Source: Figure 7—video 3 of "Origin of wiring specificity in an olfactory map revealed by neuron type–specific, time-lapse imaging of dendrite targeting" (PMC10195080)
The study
The authors label specific types of olfactory projection neurons (PNs) in Drosophila pupae and follow, in fixed brains and in live cultured brains, how their dendrites grow in the developing antennal lobe.

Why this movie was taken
It is one of three films of wild-type DL1 PNs at different ages (3, 6 and 12 h after puparium formation, APF), made to resolve single dendritic branches. This brain was dissected at 12 h APF and imaged as an explant by adaptive optical lattice light-sheet microscopy, one volume every 30 s for about 15 min. DL1 PNs (71B05-GAL4) carry a membrane Halo tag stained with JF646. The experiment also labelled anterodorsal PNs with GFP, but the frames shown are a single greyscale panel whose label marks DL1 PN dendrites; it is presumably the Halo channel. Clock is HH:mm:ss; scale bar 10 µm. Anatomical directions are not marked in the frames.

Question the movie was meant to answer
How do individual dendritic branches of DL1 PNs behave over minutes at this age, and does their behaviour differ between directions?

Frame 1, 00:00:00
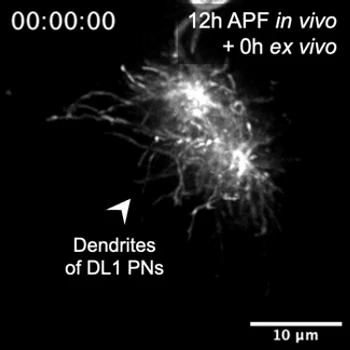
Projection neurons (PNs) are the fly's second-order olfactory neurons. Each uniglomerular type, here DL1, sends its dendrites to one glomerulus in the antennal lobe, where they receive input from matching olfactory receptor neurons, and its axon to higher brain centres. At 12 h APF the adult receptor axons have not yet reached the lobe, which they do at about 18 h (PMC6118820), so PN dendrites must set up the first coarse map without them. In other work DL1 dendrites reach dorsolateral positions using Sema-1a, thought to read repellent Sema-2a/2b from degenerating larval receptor axons (PMC5426794). Thin terminal branches, probably actin-driven, sample the surroundings, and the arbor's position should depend on which branches persist. Imaging every 30 s tests whether branch birth, extension, retraction or lifetime differs with direction.

The DL1 dendrites already form a dense but unrefined arbor, with membrane concentrated around two foci. These are probably points where major branches converge: an adult connectome lists DL1 as a single neuron per side (PMC7443706), although a lineage study inferred more than one (PMC2927434), so a second cell is not excluded. The arbor is uneven: on one side, sparse, partly forked branches reach up to roughly 10 µm beyond the dense mass, while much of the rest of the margin carries shorter, crowded processes. Such asymmetry fits directional exploration or selective survival, but one frame cannot show which branches are growing, retracting or stable, and the target direction is unmarked.

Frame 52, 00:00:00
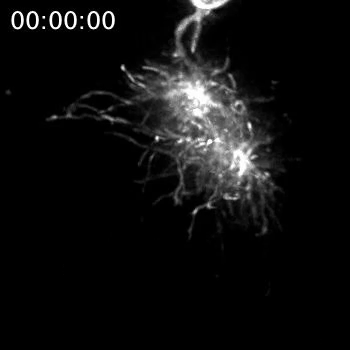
The DL1 dendrites have not measurably changed: the clock still reads zero, and the long forked branches and crowded shorter processes keep the same positions, so nothing can yet be said about growth or retraction.

The view now shows more of the neuron's layout. A strongly membrane-labelled, rounded structure about 4 µm across, cut off by the field edge, is probably a DL1 PN cell body. Two processes leave its base. One curves down into the arbor near the closer of the two foci, as expected of a primary neurite, the single process from which an insect PN's dendrites and axon arise. That makes this focus a plausible site where dendrites branch from the neurite. The other process seems to stop short of the arbor; it may be a short side branch or a neurite lost from the imaged volume. Whether the second focus belongs to the same cell remains unresolved.

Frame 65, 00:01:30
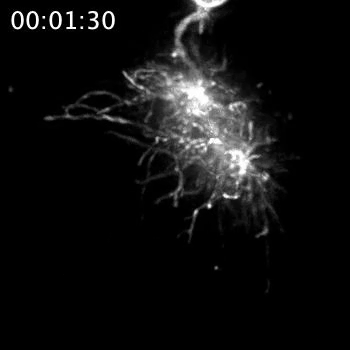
The DL1 dendrites are remodelling at their fine twigs while the larger framework holds, so change is mainly local and branch by branch. The fastest change is in the second process from the cell-body base: it falls from about 4 µm to 2 µm within the first 30 s, swings aside as a stub of about 1 µm by 1:00, and points inward again at about 1.5 µm by 1:30. Such swinging and length change favours a transient side branch over a second neurite. A fainter, blurred strand remains beside the primary neurite where the process had reached; it may be a deeper neurite, such as an axon, or part of the process out of focus.

On the side opposite the long branches, a short curved twig near the closer focus disappears within 30 s and a faint straight one fades, consistent with retraction. Elsewhere, a lower marginal branch gains small side twigs near its tip. Probably actin assembly and disassembly drive such rapid turnover.

The long forked branches keep their reach throughout, with only slight rearrangement. This weakly fits direction-dependent stability, but 90 s and a handful of twigs cannot establish a bias. The primary neurite and both foci persist.

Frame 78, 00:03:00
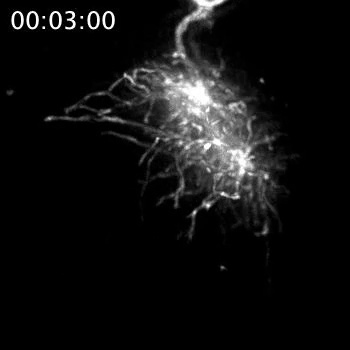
The DL1 arbor is adding membrane on its exploratory side while losing twigs elsewhere, with its main framework unchanged. The sharpest event comes in the last 30 s: the arched branch of the long forked group, angular by 2:30, is joined by a process of roughly 2-3 µm that spans the gap to the tip of a neighbouring upper branch. Either branch could have sent it out. Whether they touch or merely overlap in projection is unclear, though contact between sister branches could stabilise or repel them.

Just below, a thinner branch lengthens by about 0.7 µm in the last minute, while the longest tip holds its position, so neighbours behave independently. The short process at the cell-body base shrinks to a faint stub, strengthening the case for a transient side branch. A hooked twig near the closer focus straightens and fades, and a very fine distal filament loses its visible curled tip, consistent with retraction or movement out of focus. These opposing changes fit a directional bias, but remain too few to establish it.

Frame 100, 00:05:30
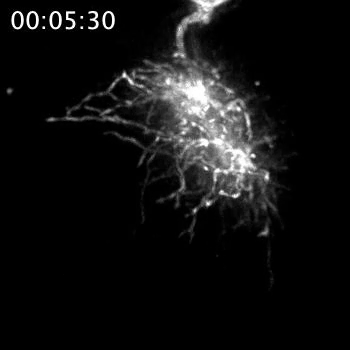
The DL1 arbor now changes most among its shorter branches, while the exploratory side settles. The process that bridged the arched branch and its upper neighbour has persisted for the whole interval, favouring a lasting association over a passing probe, although contact is unproven. The longest tip again holds its reach and the thinner branch below stops extending, so growth there comes in bouts. At the bridge's base, a looped twig loosens: its bent corner stays, but the far side of the loop fades and straighter twigs show beside it.

On the opposite side, a short straight twig lengthens toward a hooked neighbour over about two minutes and forms a continuous arc with it by 5:30. Branches around the second focus become sharper and more connected, through rearrangement or a change in depth. The lower marginal branch shows a clearer terminal fork, and a thin, broken filament farther along that margin becomes brighter and traceable to its tip. Persistent and remodelling twigs thus occur on both sides, weakening any simple directional split.

The fine distal filament's tip can be followed again, so its earlier loss was either a focus effect or a reversible retraction.

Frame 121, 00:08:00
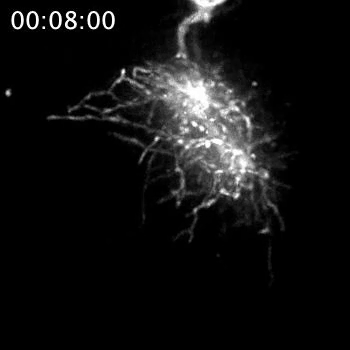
The DL1 dendrites keep remodelling by small additions and losses, and no branch makes a large advance. The forked exploratory group keeps its layout: the longest tip stays nearly put and the bridging process persists, now for about five minutes. Its kink grows a short spur, clear by 7:00, so a branch can hold position while still sprouting. The bent twig at its base sharpens into a clear hook by 7:30. By 8:00 the end of the arched branch has only a faint link to the longest branch it had seemed to meet. The thinner branch below loses about 0.5 µm of reach, mostly around 6:30, probably partial retraction.

On the opposite side, the hooked arc tightens: its straight arm shortens, and its upper end leans in to meet its partner's lower edge instead of the outer rim. One arm of the lower marginal fork, however, lengthens gradually by roughly 0.5 µm, and a distal branch beyond the second focus becomes more distinct. Growth is therefore not confined to the exploratory side; any bias probably lies in how long branches last.

Round membrane spots stand out between the foci, perhaps varicosities, vesicles or twigs seen end-on.

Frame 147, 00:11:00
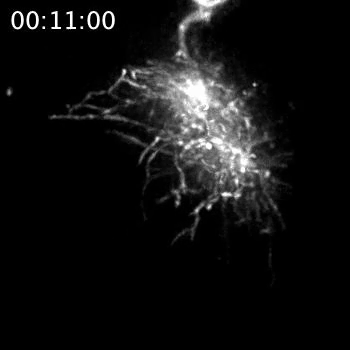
The DL1 dendrites keep their long branches and remake the twigs around them, so reach and local shape still appear separately controlled. On the exploratory side, the longest tip holds to within a fraction of a micrometre and the bridging process has now lasted about eight minutes. The arched branch next to it sends out a side spur, starting at 9:00 and just over 1 µm long at 9:30, which is gone by 10:00: the clearest complete birth and loss of a twig, and it happens on a persistent branch. The hooked twig at the bridge's base opens into straighter pieces. The faint curved branch below this group becomes stronger along its proximal part without its tip advancing. That could be added membrane, a sister twig running alongside, or a shift in depth.

On the opposite side, the hooked arc breaks into shorter pieces, probably by retraction, although tilting out of focus could add to this. Along the lower margin, one fork arm lengthens by another 0.3 µm or so. A very faint, straight filament several micrometres long can be traced again there, along a path faintly marked at 0:00, so it may be an old filament moving in and out of detection. Longer persistence of the exploratory branches remains the best, though unproven, sign of bias.

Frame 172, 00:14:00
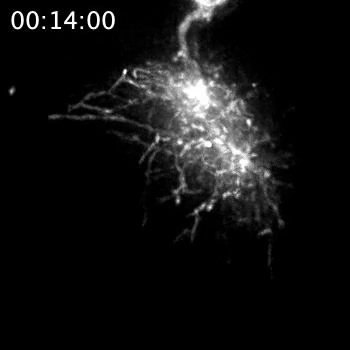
The DL1 dendrites go on holding their main exploratory branches while their thinnest processes turn over or pull back, so the stability contrast is now clearer by branch type than by direction. The longest tip has not moved appreciably, and the bridging process has lasted about eleven minutes. The arched branch again puts out a short spur, at 12:00, near the site of the one seen at 9:30; it too is gone within 30 s, so that spot may be primed for sprouting. By 14:00 a gap separates the arched branch's end from the longest branch. The twig at the bridge's base is hooked again within 30 s and mostly stays so, which suggests a mobile twig that bends and opens rather than repeated birth and loss.

The faint curved branch below this group becomes wavy by 12:00, then thin and broken, so its earlier strengthening did not last. Exploratory branches therefore also weaken, or shift in depth. Along the lower margin, the straight filament fades to a trace by 14:00, and the extended fork arm dims with little change in length. A distal branch acquires a bulbous tip by 13:30 as the tip draws back slightly, perhaps membrane gathering as it retracts.

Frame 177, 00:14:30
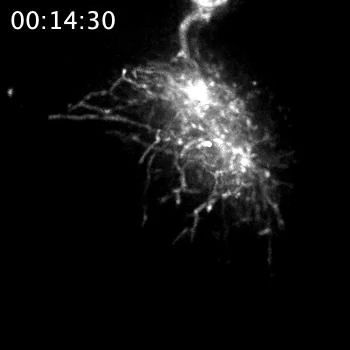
The DL1 dendrites keep their framework through the final half-minute, with only twig-scale changes, so the arbor's reach stays decoupled from the bending at its edges. The longest exploratory tip does not advance, and the bridging process beside it persists, while the arched branch's end stays separate from the longest branch. The hooked twig at the bridge's base opens partway, as expected if the same mobile twig repeatedly flexes.

Along the lower margin, a long thin filament becomes continuous to its tip without lengthening, so this is probably a change in depth or label rather than growth. The faint straight filament can also be traced outward from the arbor again, as at 0:00 and 11:00, so its visibility varies and its lifetime cannot be judged.

After about 15 minutes, long branches look stable and fine twigs labile. Directional stabilization remains plausible, but testing it needs three-dimensional tracking of branch lifetimes and a marked target direction.

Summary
DL1 projection neurons build their part of the olfactory map by putting out many fine dendritic branches, probably actin-driven, and keeping some of them. Here a primary neurite, apparently from the cell body at the field edge, feeds an arbor with two dense foci. This framework holds throughout, and so does the asymmetry present at 00:00: long forked branches on one side, shorter crowded processes around much of the margin.

The twigs change within 30 s to minutes. A side process at the cell-body base falls from about 4 to 2 µm in the first 30 s, swings about, and is a stub by 03:00. At 03:00 a process spans the gap between two exploratory branches, and the link lasts to 14:30. The arched one of these sprouts a spur of about 1 µm at 09:00-09:30, gone by 10:00, and another at 12:00. The longest tip stays within about half a micrometre. On the opposite side, a hooked arc forms by 05:30 and is in pieces by 11:00. One lower fork arm gains about 1 µm between 01:30 and 11:00, then stops. No branch makes a large advance.

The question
Partly. Individual branches differ: long branches keep their reach for about 14 minutes, while fine twigs extend, bend, fade or retract within minutes (01:30, 05:30 and 11:00 compared with 14:30). A directional difference is only suggested. The longest, steadiest branches lie on one side, whereas the opposite hooked arc is short-lived. Against a simple split, the lower fork arm grows and persists, the exploratory arched branch makes the briefest spurs, and a curved exploratory branch is thin and broken by 14:30. Branch type therefore explains stability at least as well as direction. The target direction is unmarked, depth is not resolved, and few branches were followed, so selective stabilization remains plausible but unproven.

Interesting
1. The bridge between sister branches lasts more than 11 minutes, while the arched branch's apparent junction with the longest branch is faint by 08:00 and open from 14:00. Some sister contacts may be adhesive and others released. Persistence of the bridge is fairly sure; contact is not. Three-dimensional two-colour labelling of single cells, then perturbing candidate adhesion molecules, would test this.

2. The arched branch sprouts twice near the same spot, at 09:30 and 12:00, and each spur is lost within 30 s. A local patch of actin regulators or a cue from a neighbouring cell may prime that spot. Both spurs are clear, but two events could be chance. Faster co-imaging of actin and membrane would show whether actin gathers there before each spur.

3. Rounded gaps about 2–3 µm wide, beside the exploratory branches and between the lower branches, persist from 01:30 to 14:30. Dendrites may be skirting unlabelled neurites or glia. The gaps are moderately sure, their cause a guess. Labelling all PNs, receptor axons and glia would show what fills them, and ablating the occupant would test exclusion.

